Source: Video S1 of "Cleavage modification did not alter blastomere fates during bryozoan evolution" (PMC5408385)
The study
The authors film living embryos of this marine colonial invertebrate in 3D over time (4D microscopy), trace individual cells by hand, and map MAPK signalling and developmental gene expression, to compare its development with that of spiral-cleaving animals such as molluscs and annelids.

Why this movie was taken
It is part of the basic description of normal development. Two different untreated embryos are shown side by side: wt1, seen from the animal pole (left), and wt2, seen from the vegetal pole (right). Two individuals were needed because the embryo is opaque. Imaging is differential interference contrast, with no fluorescent marker or colour code. Stacks of 40–60 optical slices were taken every 40 s at 15 °C, and the in-focus parts of each stack were merged into one image. Playback is 1000× at 25 frames per second, with wt2 sped up by 10% to match stages. The movie covers about 3 to 25 hours post activation of the egg (21.8 h). No clock or scale bar is visible in the two frames checked, which are very dark.

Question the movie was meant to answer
How do the cells divide and become arranged, and how does the embryo's overall shape change, as seen from each pole?

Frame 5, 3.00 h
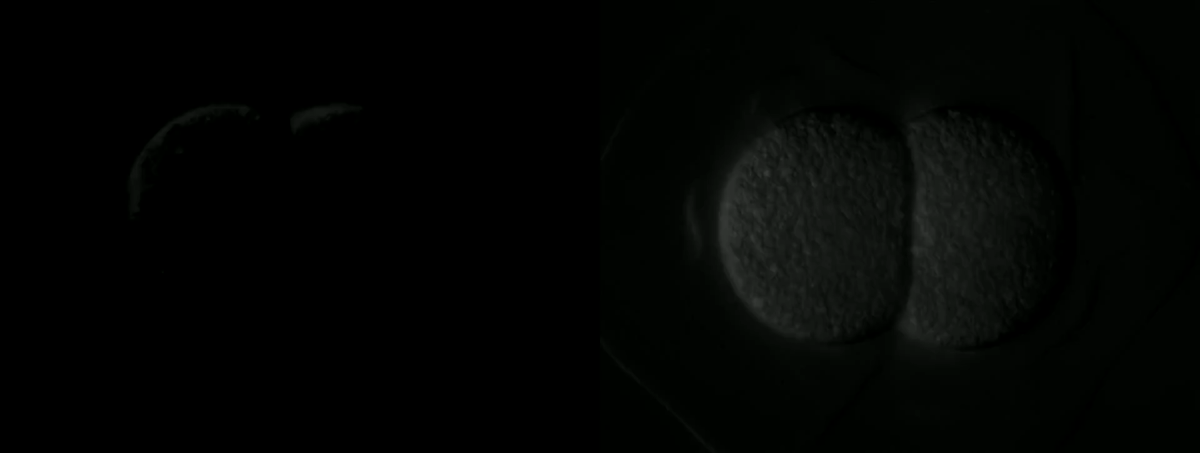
Each embryo is a small, free-developing bryozoan egg that must build a swimming, feeding cyphonautes larva from a fixed store of cytoplasm and yolk. In early cleavage the cells mainly subdivide this material, with little growth. At each division the spindle sets the plane, and an actomyosin ring then pinches the cell in two. In other bryozoan work cleavage is biradial: the blastomeres form a pattern with two perpendicular planes of symmetry, unlike the oblique, alternating divisions of spiral cleavers. The movie tests how these unperturbed divisions place cells around the animal and vegetal poles, and how the embryo changes shape as its tissues form.

The embryos are now at the two-cell stage. In wt2, seen from the vegetal pole, first cleavage has separated two similar, granular blastomeres, the granules probably being yolk. Viewed along the animal-vegetal axis, the furrow crosses the whole embryo, so the division was meridional. The blastomeres press flat against each other, which suggests adhesion after furrowing, and the slightly narrower look of one could be tilt. In wt1, only two arcs of cell edge parted by a gap emerge from the darkness, consistent with two cells but too little to judge their sizes. No nuclei or spindles are resolved, so the next division cannot be timed from this frame.

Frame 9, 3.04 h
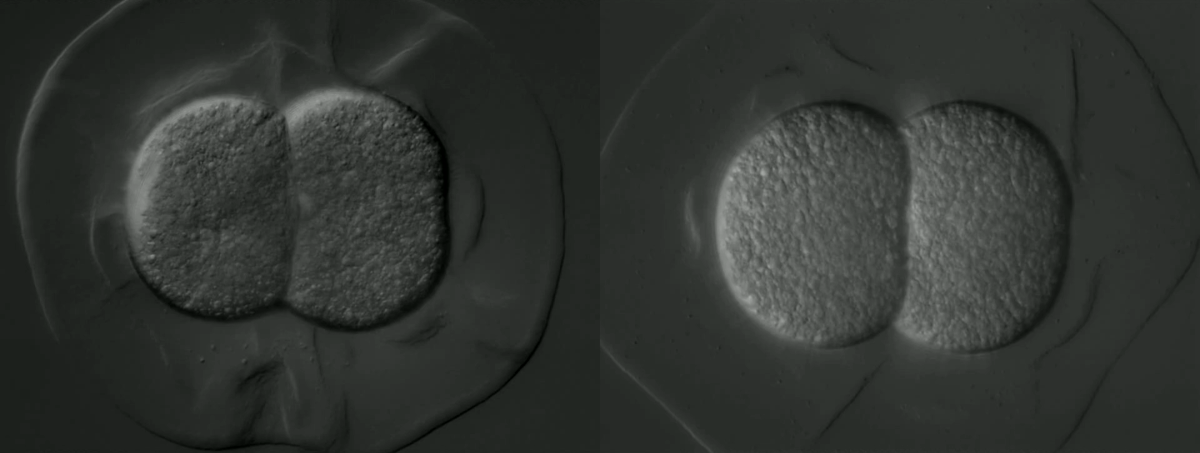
Both embryos remain at the two-cell stage, with no new division in these roughly two minutes; the brightening is a fade-in, not a change in the cells. wt1 can now be read, and from the animal pole it has two similar granular blastomeres pressed along a single complete furrow. The two views therefore agree that first cleavage was meridional and roughly equal.

Each embryo sits inside a wide, creased envelope, probably the one raised at egg activation, with a large fluid-filled space that gives the blastomeres room to change shape. The small, smooth spot beside wt1's furrow could be a polar body, which would fit the animal-pole view, or a patch of yolk-poor cytoplasm.

One blastomere in wt1 is flattened on its outer face, and the matching cell in wt2 slightly so. This could be early shape change before second cleavage, but no spindle or deepening furrow confirms it.

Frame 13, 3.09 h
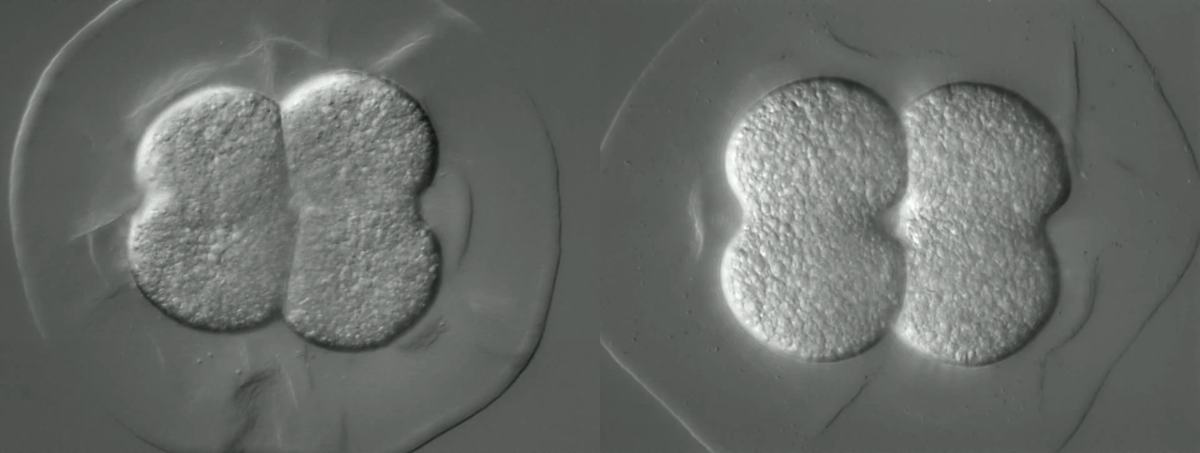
Both blastomeres in each embryo have entered second cleavage almost together, so their cell cycles are still closely synchronised. Within about three minutes each cell has lengthened along the first cleavage plane and pinched at its middle, probably by a contracting actomyosin ring. The flattened outer face in wt1 now carries a furrow, supporting the earlier reading of it as pre-cleavage shape change.

The furrows run perpendicular to the first and mark off similar halves, so the hidden spindles probably lie parallel to the first cleavage plane. In wt2 one cell is constricted on its inner side too, opening a small space against its sister, so local pulling has overcome their contact. Granular cytoplasm still appears continuous across its waist, so cytokinesis is unfinished; in wt1 faint lines cross the cells between the notches.

This is heading toward four roughly equal cells, but spiral cleavers also make perpendicular first divisions, so it does not yet separate the two patterns.

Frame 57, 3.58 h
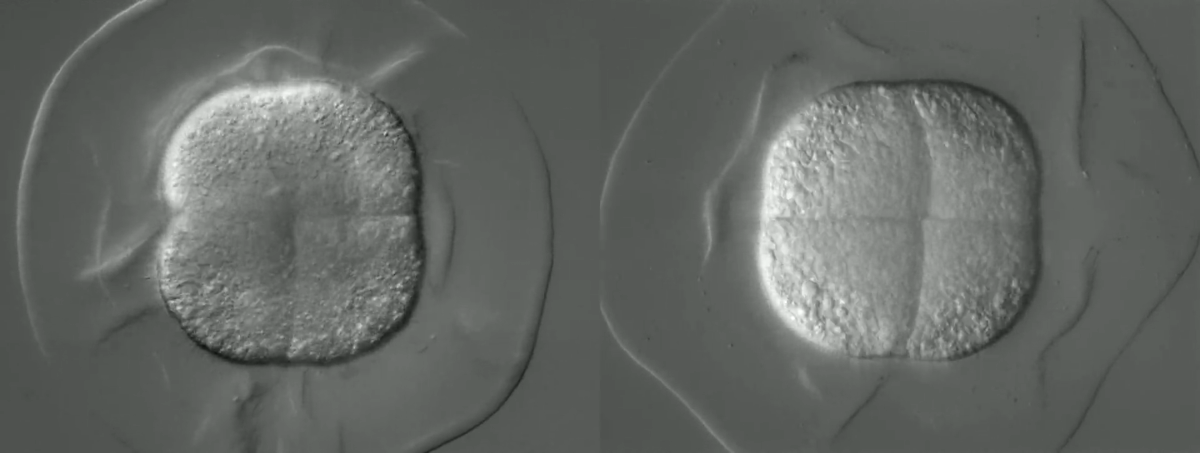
Second cleavage finishes, and the four blastomeres of each embryo then compact. Within about five minutes the furrows cut through, and wt2's daughters round up with a clear gap between the upper and lower pairs. By 3.26 h the gap has closed as sisters adhere. Over the next 20 minutes contacts widen, notches shallow and the outline becomes a rounded square, probably as adhesion rises and cortical tension falls at contacts. wt1's boundaries fade but partly persist, so tight apposition is likelier than fusion.

The coarse granules also sort within each cell: they remain at the outer margins while the surface near the central junction turns smooth, in both polar views. Yolk may be moving outward or sinking below the central surface, probably by cytoskeletal transport; this merged view cannot separate these.

Four near-equal cells meet almost at a point with no evident cross-furrow, but only third cleavage can show whether divisions are oblique. It has not begun.

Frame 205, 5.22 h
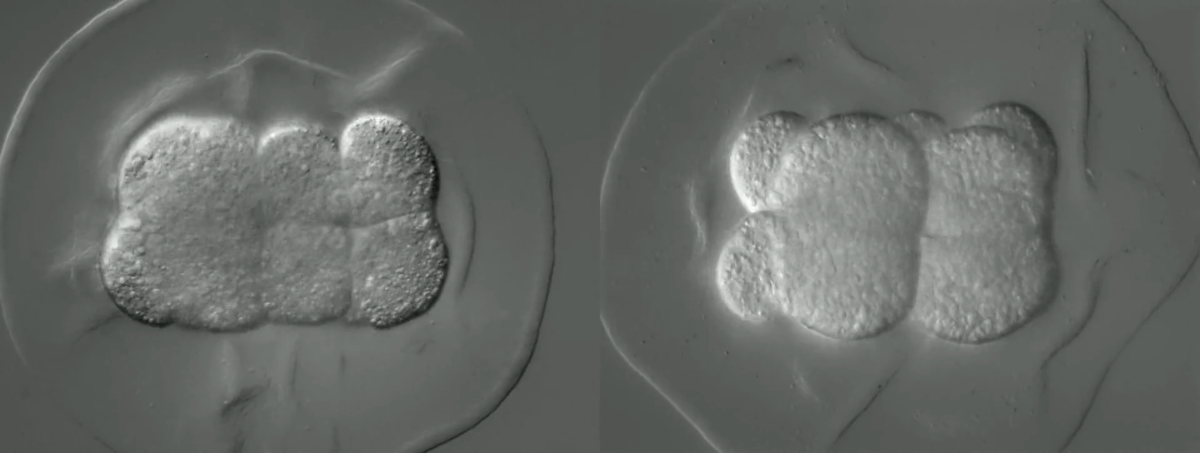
Two rounds of division take each embryo from four cells toward sixteen, and third cleavage now speaks against the spiral pattern. By 4.12 h the blastomeres have rounded up, and in wt2 a second tier shows as crescents behind the four vegetal cells. The spindles therefore probably stood along the animal-vegetal axis. The hidden cells lie largely behind their vegetal partners rather than rotated into the furrows; tilt could explain their offset. The tiers then flatten together again.

In wt1 one meridional groove deepens by 4.94 h. The animal cells then extend perpendicular to it and divide, at least in one half, into inner and outer cells; the other half has lengthened but its boundaries are unclear. wt2 shows outer animal cells protruding past four still-undivided vegetal cells, so the tiers are now out of synchrony.

This makes the embryo a two-fold symmetric rectangle, as biradial cleavage predicts. Outer animal cells look coarsest, probably inheriting the granules sorted outward earlier.

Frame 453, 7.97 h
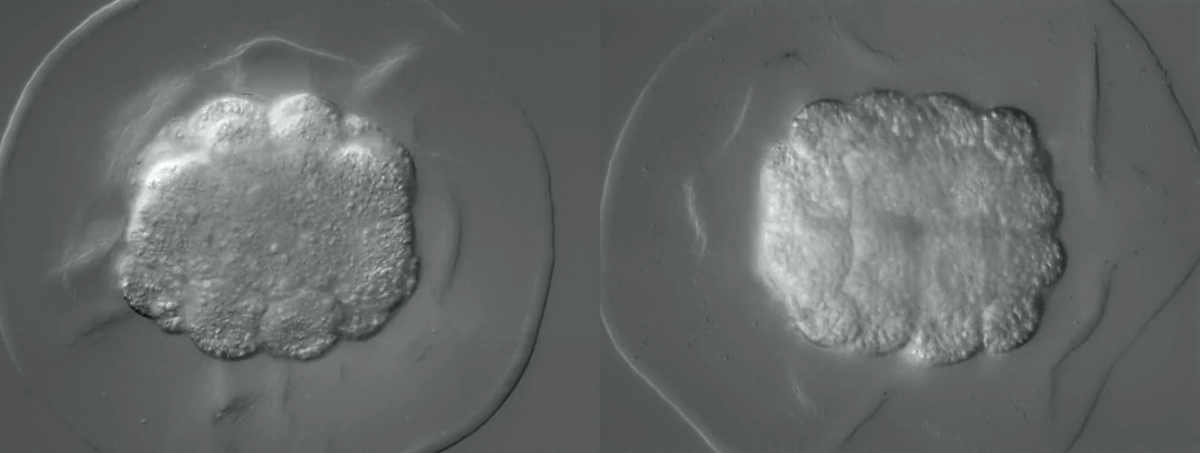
The embryos complete the sixteen-cell pattern within minutes and then enter another round that widens them. By 5.31 h wt1's eight animal cells form four pairs, so its other half has divided too, and in wt2 the four lagging vegetal cells have also split into four pairs along the same axis. The tier asynchrony was therefore a delay of only about five minutes, not arrest. In other work on this species the third division is equatorial and the next runs parallel to the first cleavage plane [PMC5104510], which fits these rows.

After the cells flatten together, wt1's inner cells divide across the long axis by 6.73–6.90 h and bulge from its long side. Granule-rich cells bud out along wt2's long sides by about 7.0 h, and further cells bud around wt1's margin from about 7.5 to 7.97 h. Many spindles therefore probably now lie across the long axis, adding cells sideways and turning the rectangle into a nearly square, lobed disc. Continued two-fold symmetry supports biradial cleavage.

Coarse granules stay with marginal cells while the vegetal centre remains smoother, so division is probably partitioning the cytoplasm sorted earlier. Merged focus hides many central boundaries, so an exact cell count is unsafe. No internalisation is visible yet.

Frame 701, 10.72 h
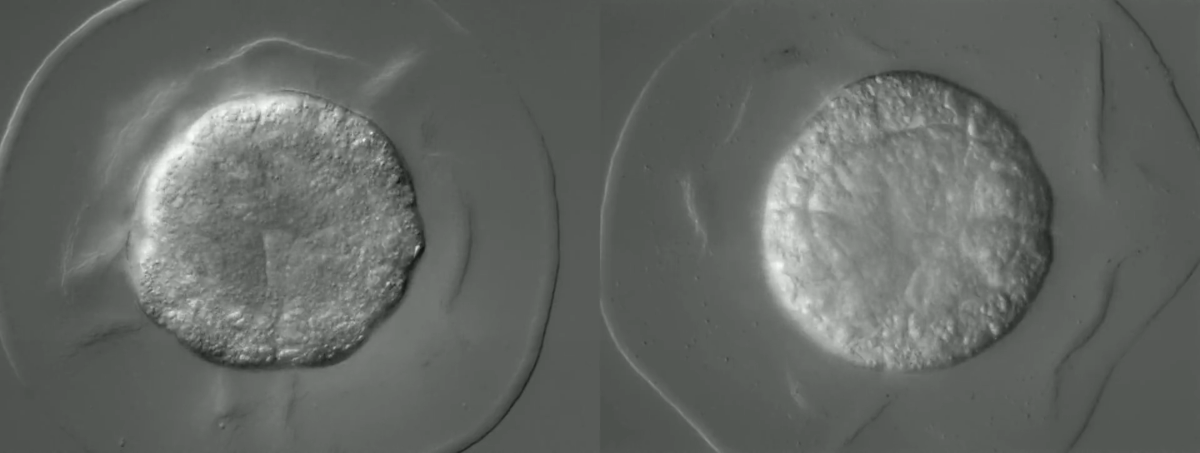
Both embryos add more marginal cells and then compact, turning the four-sided disc into a nearly round one. Marginal cells repeatedly round into lobes and flatten, as expected when cortical tension rises for mitosis and adhesion widens contacts afterwards. wt2's rim bulges mainly on one side at 9.34 h, then is nearly smooth by 9.80 h. wt1 has deep notches around rounded marginal cells at 10.0–10.26 h, but these have largely closed by 10.72 h.

Divisions are no longer equivalent in the four quadrants. wt1's lobes at 10.2 h largely spare one sector. The authors' cell tracking of this same embryo shows one animal cell dividing in each of the A, B and C quadrants at about 10.0–10.2 h, while its counterpart in that sector, the D quadrant, does not. This is an early break in two-fold symmetry, at the level of the cell cycle rather than tilt. Its cause is not visible here.

At wt1's animal pole, boundaries meet in a cross by 8.89 h and partly persist, so compaction has not erased the early quadrants. In wt2, a coarse-granuled rim now surrounds smoother vegetal cells, supporting continued partitioning of sorted cytoplasm. Creases at their border may reflect unequal cell heights, but no vegetal cell is clearly sinking inward, so gastrulation cannot yet be claimed.

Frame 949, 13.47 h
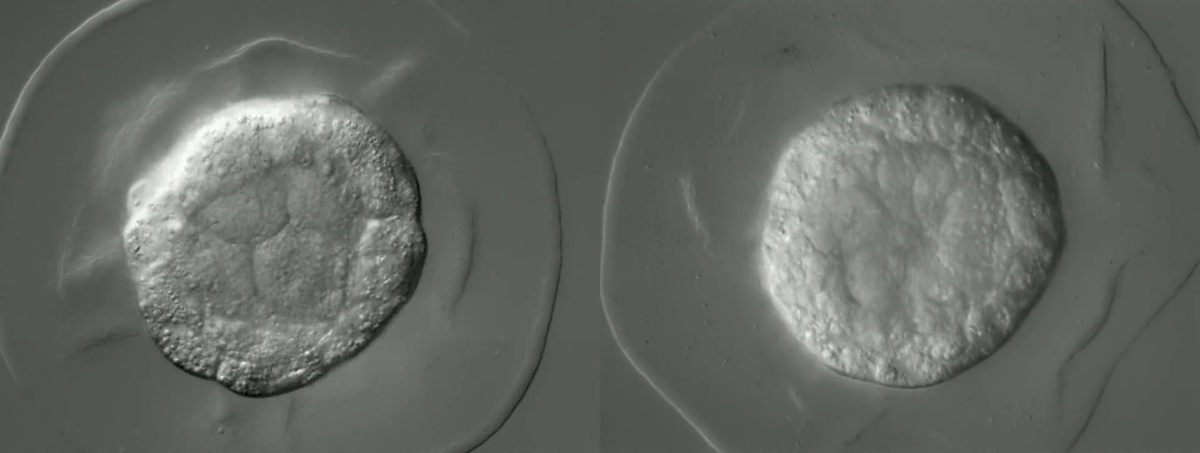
Wt2's vegetal cells now close over the centre of their pole, so gastrulation has very probably begun. From about 11.6 h, cells around the vegetal centre become long wedges pointing inward. The exposed centre narrows to a slit by 12.3 h and nearly to a point by about 13.0 h, and rounded cells separated by deeper grooves then bulge beside it by 13.47 h. Central cells probably constrict their outer surfaces and sink while neighbours spread over them. The authors' tracking of this same embryo identifies the four large vegetal blastomeres as the cells that internalise, and two of their marks leave the surface slices between about 12.3 and 13.3 h. The merged surface view shows the closure but not their path underneath.

At wt1's animal pole, smooth central cells acquire clear borders and become set off from a coarse-granuled rim, most sharply between 12.09 and 13.47 h. From other bryozoan work, these cells probably prefigure the larval apical disc and the rim the ciliated corona, but no cilia are visible. The early cross is clear again at 12.55 h, then becomes offset by 13.47 h, so central cells are probably dividing or exchanging contacts.

wt1's quadrants stay out of step. In the authors' tracking the delayed D-quadrant cell divides only at about 11.7–11.9 h, nearly two hours after its counterparts. wt2's outline is pointed on one side at 13.01 h, then softens.

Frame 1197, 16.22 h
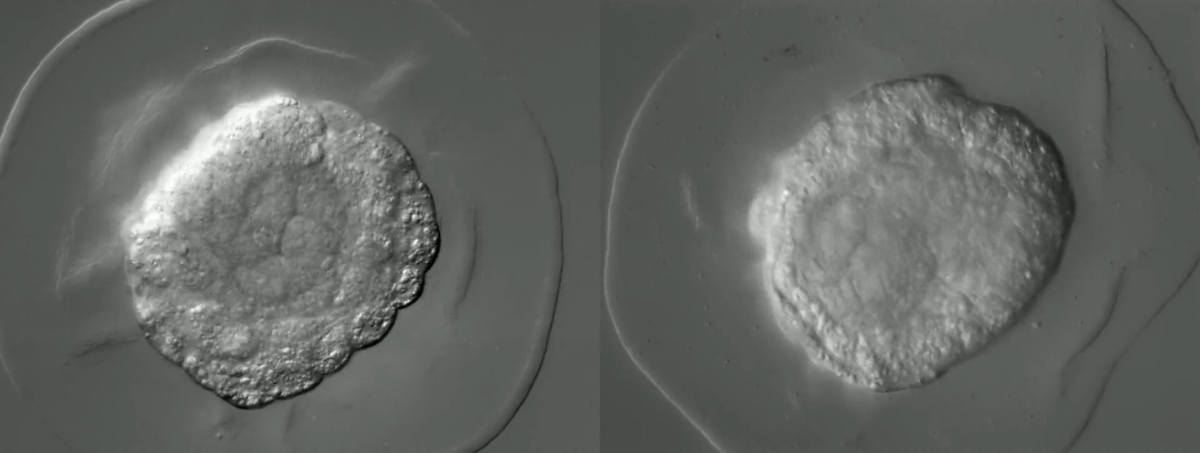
The animal cells go through another round of division, cutting the smooth central field into smaller cells. In wt1, a new border divides a cell at the edge of the field by 13.91 h. One large central cell then rounds into a dome by 14.39 h and stays rounded until about 15.11 h, as expected before and during mitosis. Within about five minutes two smaller rounded cells take its place, so division is likelier than contact exchange, and the early cross no longer organises the field. The field also looks narrower by 16.22 h, perhaps through apical constriction or encroachment by the rim.

wt1's rim gains a row of small, persistent lobes, so marginal cells have probably multiplied. This fits the proposed corona precursor, though no cilia are resolved.

In wt2, the vegetal grooves shallow by 15.30 h, then new cell borders appear in a smooth field lying nearer one side. These are probably borders of vegetal ectoderm that has spread over the site of internalisation, because the authors' tracking of this embryo shows those cells multiplying over the same hours. The cells beneath are not visible here. A bulge beside a notch persists from 14.84 h, making lasting asymmetry of the outline more plausible, though tilt could contribute.

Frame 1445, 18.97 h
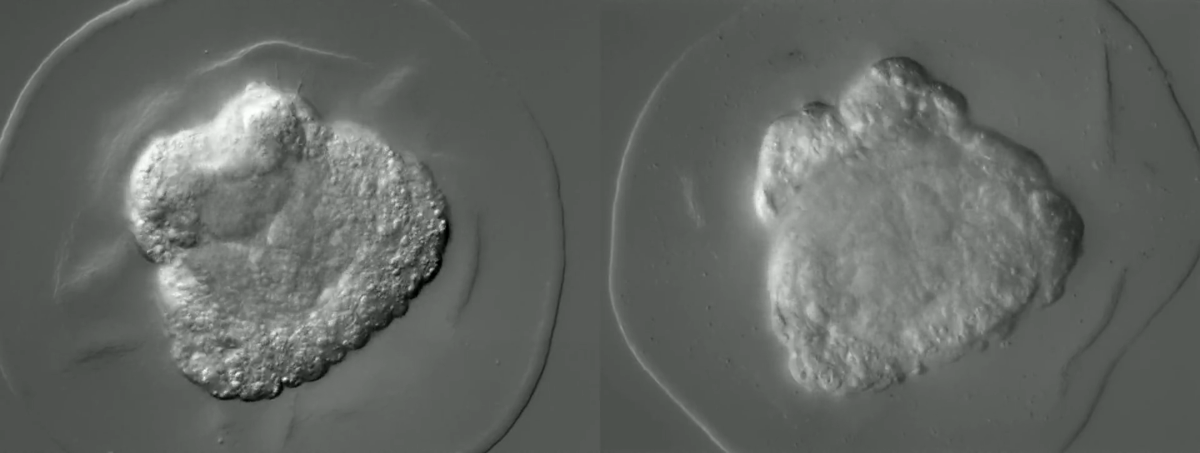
Both embryos now lose their round shape as one sector of the rim reorganises, so the symmetry already broken in cell division becomes visible in body form. In wt1, notches at both ends set this sector apart by 16.67 h. It stays a smooth ridge until 18.51 h, then folds quickly into two lobes by 18.97 h. The authors' tracking of this embryo places it on the D quadrant, with parts of the two flanking quadrants; in this species one four-cell blastomere builds posterior structures [PMC5104510], so this end is probably posterior. wt2 develops shoulders from 17.14 h, and a notch between two lobes deepens late. The same sequence in both embryos makes tilt an unlikely cause, although wt2's playback was adjusted to match stages, so equal timing is not independent evidence. Local contraction or bending of the epithelium could drive the folding, perhaps helped by cell movement underneath.

Elsewhere, wt1's rim becomes more finely scalloped, so its cells have probably divided again. Hair-like lines beside one lobe at 18.97 h could be first cilia, or debris.

wt1's smooth field still contains large cells, so the earlier round did not subdivide it uniformly. The ridge encroaches on one side, probably partly overlapping it. wt2's vegetal borders fade by 17.59 h, which could reflect smaller cells; no further entry is visible.

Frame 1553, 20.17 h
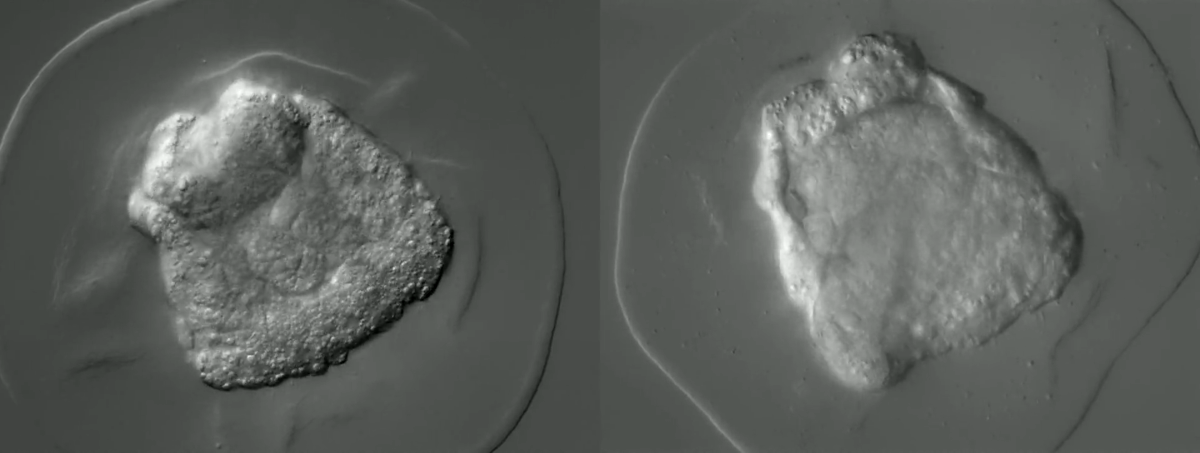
The embryos now turn the lobed sector into a separate body region and acquire angular, straight-sided outlines. In wt1, the smooth patch beside the ridge tilts from 19.37 h and becomes the slope of a bulging dome by 20.17 h. I earlier read this as the ridge overlapping the patch, but the patch stays visible, and the authors' D-quadrant marks still lie on it, so it is mainly being lifted. Differential contraction could bend the sheet, or cells accumulating beneath could push it outward; this surface view cannot separate them.

Next to the dome, a round group of small cells with clear borders emerges from 19.57 h. Its position fits an apical disc precursor, though its identity is a guess.

In wt2, the margin folds into a raised border along one side while the vegetal field stays broad and smooth. A groove also sharpens between that field and the lobed sector, as if the epithelial territories are bending apart. No opening or cell entry is visible.

Fine, straight hairs in wt1 stand at the cleft beside the lobe in several views between 19.0 and 19.5 h, changing their angle, and shorter ones appear along the neighbouring rim by about 20 h. Cilia are therefore likelier than debris, though beating cannot be resolved.

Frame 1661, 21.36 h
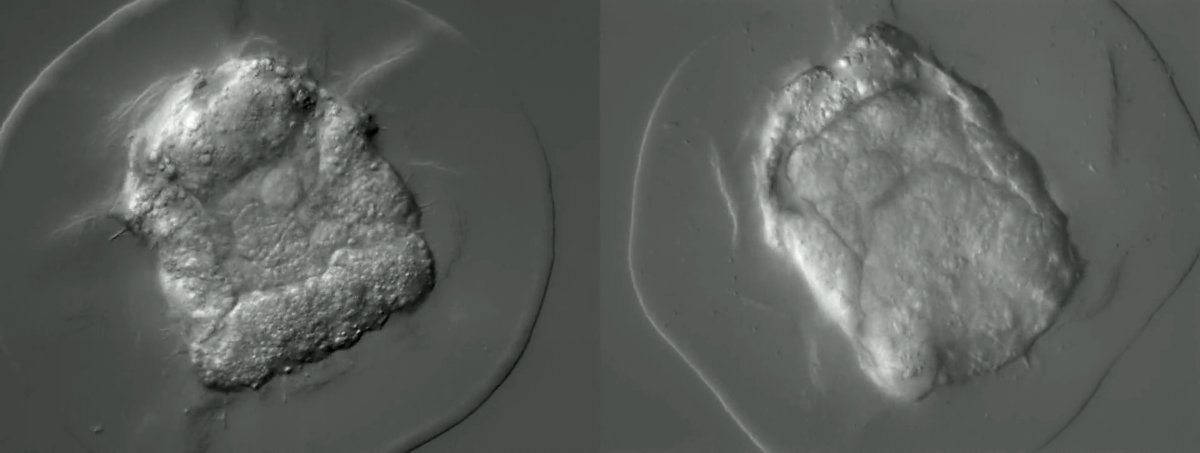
Both embryos now fold the lobed sector back into a more continuous body wall, and marginal cells are probably growing cilia. In wt1, the notch between the two lobes fills by about 20.8 h, leaving one broad dome bordered by granular cells. This softens my earlier reading of it as a separate body region. Fine hairs recur at the rim from about 20.3 h and are numerous beside the dome by 21.36 h. The case for cilia therefore strengthens, though beating cannot be resolved and some could be debris.

The round group of small cells persists, supporting a stable apical territory. Beside it, a wedge-shaped cell or bulge becomes round by 21.36 h, possibly before mitosis. The opposite granular band also stands out more sharply as a raised fold.

In wt2, branching grooves sharpen by 20.76 h and persist, dividing the vegetal field into one large and several smaller areas. Epithelial folding or internal tissue borders could produce them; no cell entry is visible.

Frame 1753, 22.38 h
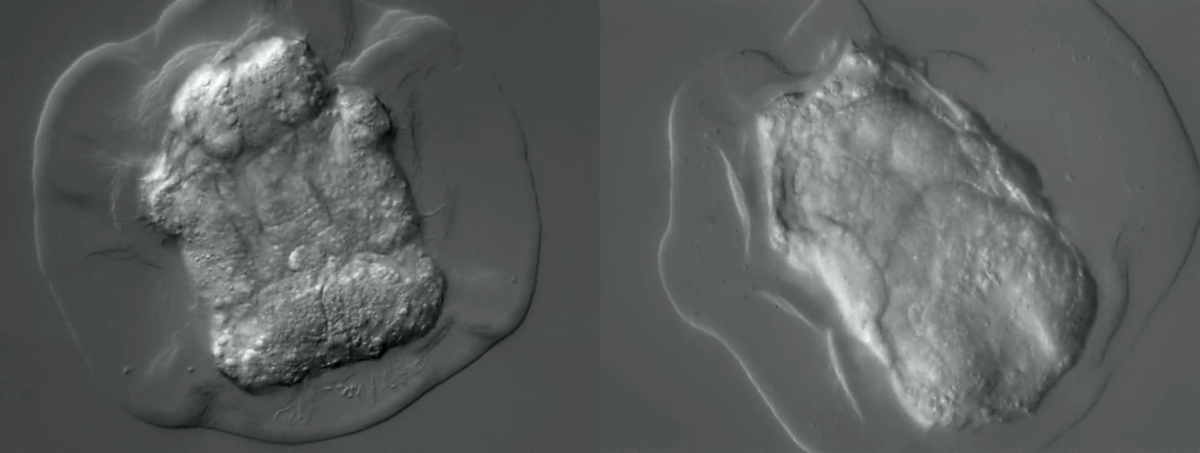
Both embryos now lengthen between the lobed sector and the opposite end, so their territories bulge apart again. In wt1, the broad dome draws away from its neighbour between 21.36 and 21.53 h, opening a deep notch, and a seam crosses it by 21.71 h. The dome's merger into a continuous wall was therefore temporary. The sheet between dome and granular band is probably stretched as the ends separate: its cells' rounded borders give way to long, straight ones by 22.38 h. The round cell flattened by 21.53 h without visible daughters, so mitosis there stays unproven. The granular band thickens and a cleft cuts it late.

In wt2, the body extends and its grooves soften as the vegetal field swells. Epithelial rearrangement or internal tissue growth could drive this.

Hairs persist at wt1's rim, supporting cilia. Both envelopes become indented, near wt2's pointed tip and around much of wt1, perhaps pulled by attached cilia or softening before hatching.

